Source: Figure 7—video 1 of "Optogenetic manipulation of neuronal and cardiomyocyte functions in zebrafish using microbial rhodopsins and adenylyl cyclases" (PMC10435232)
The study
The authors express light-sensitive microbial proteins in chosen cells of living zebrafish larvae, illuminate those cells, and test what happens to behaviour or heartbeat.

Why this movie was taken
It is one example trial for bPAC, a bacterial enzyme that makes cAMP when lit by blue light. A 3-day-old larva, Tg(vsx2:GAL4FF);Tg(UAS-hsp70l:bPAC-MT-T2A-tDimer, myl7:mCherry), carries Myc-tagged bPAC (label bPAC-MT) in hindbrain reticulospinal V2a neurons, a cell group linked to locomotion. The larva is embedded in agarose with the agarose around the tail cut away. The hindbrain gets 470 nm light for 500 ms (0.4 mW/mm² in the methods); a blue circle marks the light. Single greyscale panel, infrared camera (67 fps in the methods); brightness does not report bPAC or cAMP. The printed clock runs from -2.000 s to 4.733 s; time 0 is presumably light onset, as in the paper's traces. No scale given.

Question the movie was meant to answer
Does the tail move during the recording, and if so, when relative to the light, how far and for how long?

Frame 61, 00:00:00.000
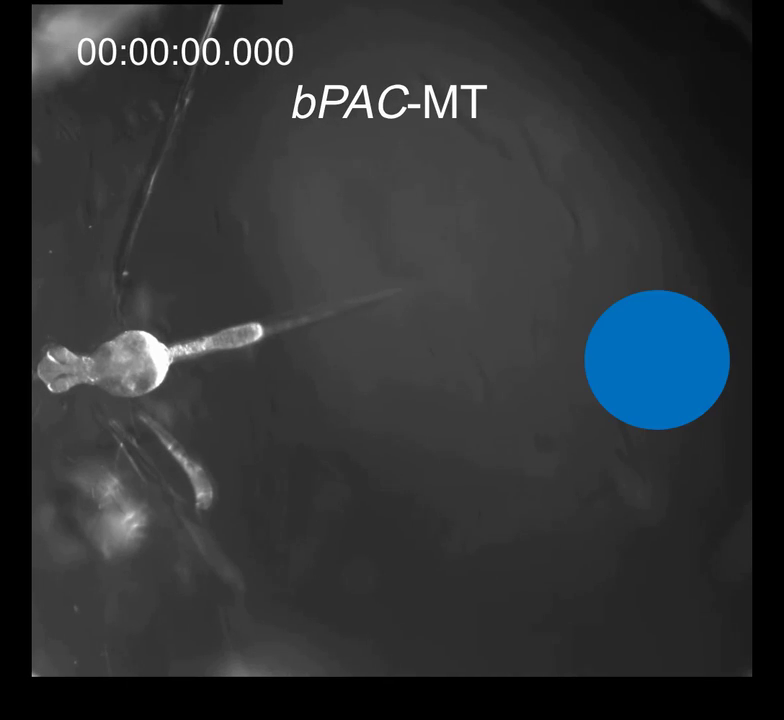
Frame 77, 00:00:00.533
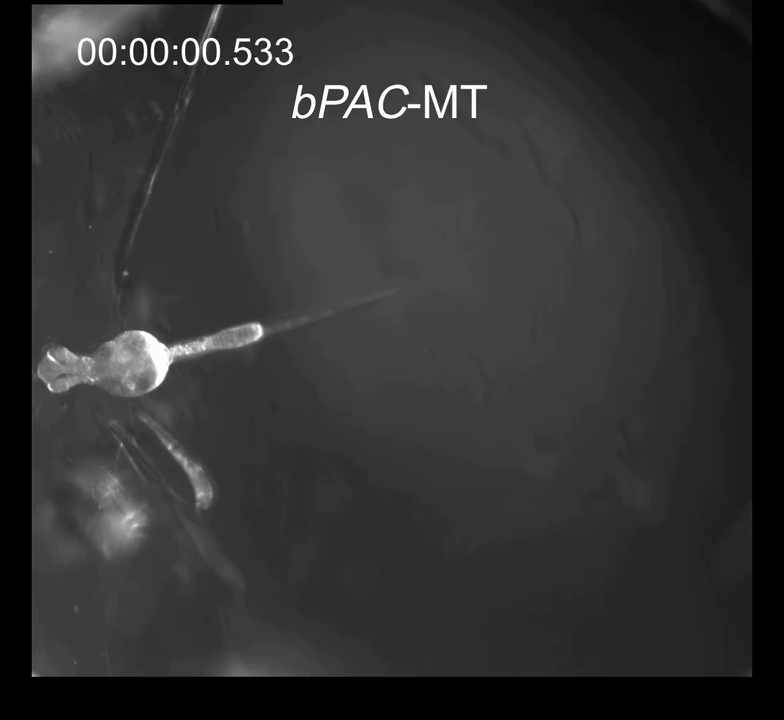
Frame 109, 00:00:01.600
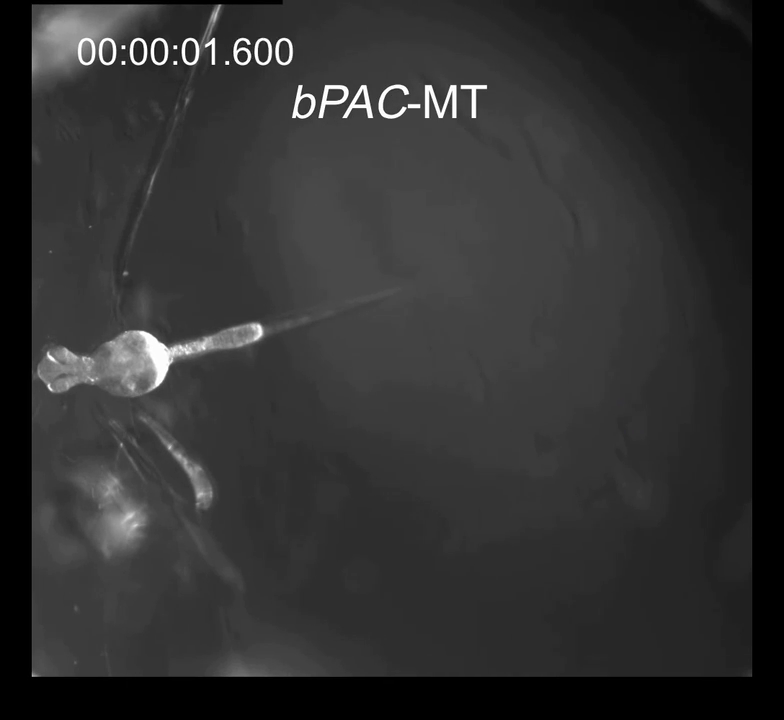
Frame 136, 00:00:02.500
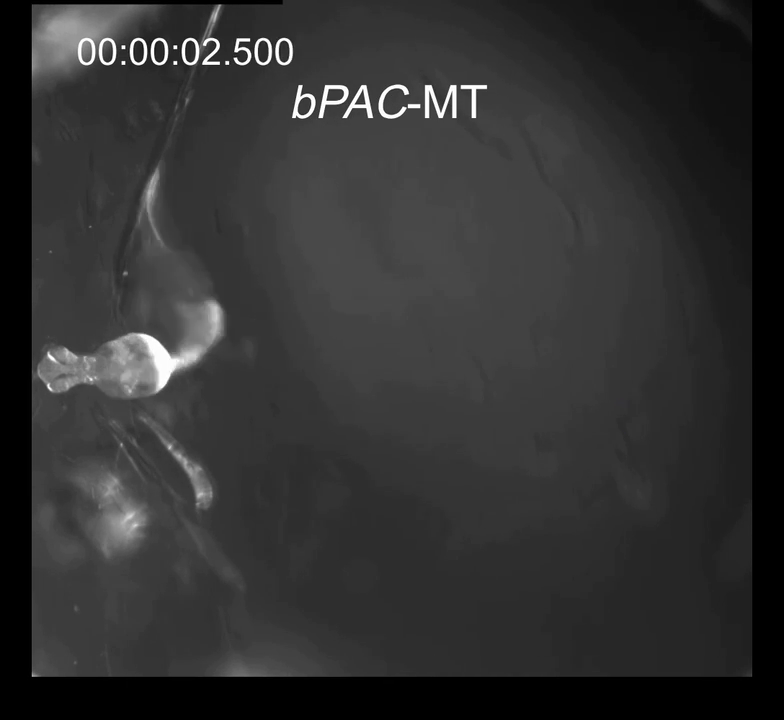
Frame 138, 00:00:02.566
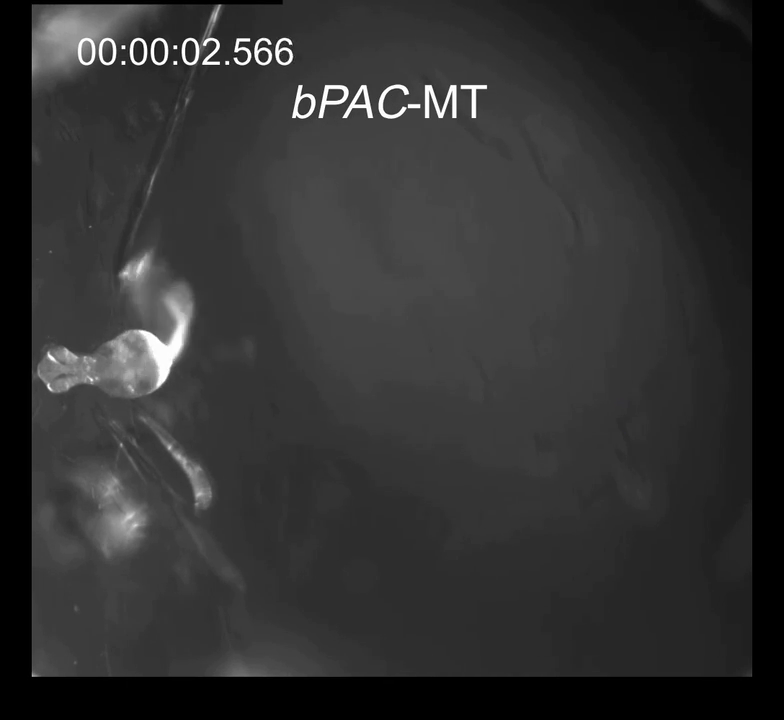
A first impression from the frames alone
Full-strength tail movement starts about 2 s after the blue pulse has ended, with no visible build-up. Frames: the stimulation circle is present from 0.000 to 0.500 s. The tail keeps its straight resting line up to 2.466 s (notes) and is strongly bent at 2.500 s. No small twitch or gradual tensing precedes the bend. Established: bPAC makes cAMP, a second messenger, and stays active for a time after light, so a lag is plausible. In the same cells, channelrhodopsin acts in about 0.06 s and a Gq-coupled rhodopsin in about 3 s (PMC10435233, cited in the notes). Inference: V2a excitability may rise silently until the locomotor network switches on all at once. The lag may lie partly downstream of cAMP (PKA, channels, network recruitment). One trial cannot exclude a chance spontaneous bout.

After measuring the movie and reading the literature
Fish tail moves two seconds after light ends
After a half-second blue flash on a fish whose swimming-related brain cells carry a light-driven cAMP enzyme, the tail shows no visible swing for two more seconds and then swings strongly, a delay that the authors already plot, average and discuss.

Cause and mechanism are untested here: no no-light trials, no V2a recording and no CNG or PKA block exist in this material. What is seen is one larva in one trial. Half a second of blue light falls on its bPAC-carrying hindbrain, no tail swing is visible for two seconds more, and the tail then bends strongly. The light mark covers frames 61-76; nearly 12,000 pixels change at frame 136 (2.500 s), after a wait in which no frame exceeds 30 apart from the mark itself (picture). The same measure follows the slow return after the bout.

'No build-up' holds only at coarse scale. The bright trunk steps by 0.7 px at 2.167 s, and the trunk end drifts by a similar amount. Equal steps occur before the light, and the head steps at the same frame, so compression is the likelier cause, but it is not proved. The authors' faster trace is flat until about 2.5 s.

A quiet wait and abrupt start recur in 2 of 3 other movies, OaPAC and BeGC1; the third, a channelrhodopsin, moves at 0.066 s, so the lag is not muscle or camera. Nor is such a lag peculiar to cAMP: a plotted GtCCR4 channelrhodopsin trial also starts at about 1.2 s.

None of this is new. The paper gives a mean latency of 2.6 s, plots the trace and proposes a cyclic-nucleotide threshold for CNG channels, close to the first reader's silent rise. In tectum the cAMP indicator changes mostly within a second, which would place some lag downstream, but under continuous light and in other cells. A rise in bout probability fits as well; both model types were proposed for visually driven swimming.

One caution remains. By my reading of the published dots, 12 of 13 bouts in bPAC siblings fell within 6 s of the light, and their latencies match those of bPAC larvae (p=0.89). The paper calls them spontaneous; they might be responses to blue light. Against this, only 4 of 13 OaPAC-sibling bouts came so early, and KnChR siblings moved in only 4 of 48 trials at the same wavelength, though with a shorter pulse. The dots come from eight larvae per group and the windows were chosen afterwards. bPAC still more than doubles the response rate (28 against 12 of 48 trials), so its effect on rate stands, but about 57% is the excess for any one response, and for OaPAC the rate difference was not significant.

Verdict: coarse observation confirmed, mechanism plausible but untested, already reported.

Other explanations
1) Endogenous response to 470 nm light (about 0.25 for this trial). For: 12 of 13 bPAC-sibling bouts come within 6 s; the hazard of the first 8 s predicts about 20 more first bouts in 8-30 s and 1 was seen; latencies of siblings and bPAC larvae do not differ (medians 3.1 and 2.3 s within 8 s, Mann-Whitney p=0.89, n=12 and 28). The companion paper reports 35% of control trials moving with 405 nm light in one line. Mixed: in OaPAC siblings only 4 of 13 bouts come before 6 s and a constant hazard is not rejected (KS p=0.14), although the 8 s window test gives 14.4 expected and 6 seen (p=0.003). Against: KnChR siblings given 470 nm (100 ms) moved in only 4 of 48 trials, 3 of them after 5 s; bPAC more than doubles the rate. My p values treat trials as independent although they come from 8 larvae, dots were read by eye, and the 6 and 8 s windows were not fixed before seeing them. 2) Spontaneous bout (about 0.12). For: single trial. Against: 28 of 32 bPAC first bouts fall within 8 s of a 30 s window. 3) Raised bout probability rather than a threshold: not separable here; larval optomotor swimming has latency >1.5 s, with integrate-and-fire and Poisson models both proposed. 4) Export or splice artefact (<0.05): the figure trace has the same onset.

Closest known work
Nearest: PMC10435232 (opened), the source: apparently the same trial plotted, same latency, same threshold idea; nothing in the finding is left as new. PMC10435233 (opened): same cells and assay, Gq-coupled SpiRh1 latency 3.23 s against 0.0555 s for ChRWR; different messenger, 1 s light. PMC4436576 (opened, passages): optomotor swim latency >1.5 s, threshold and Poisson models; visual stimulus. PMC4569695 (abstract only): BeCyclOp (BeGC1) raises cGMP, C. elegans. PMC8522238 (abstract only): bPAC raises cAMP rapidly and may have dark activity.

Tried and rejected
Sub-pixel tracking for pre-bout tensing: synthetic 1 px shifts are recovered on the trunk and imperfectly on the tail; real traces move in steps of up to about 1 px both before and after the light, so it neither shows nor excludes a tiny build-up. Ridge position at fixed columns fails where contrast is low. First script failed on an import. Searches for another bPAC zebrafish locomotor study and for a blue-light response of sibling larvae gave no match beyond the source and its companion.

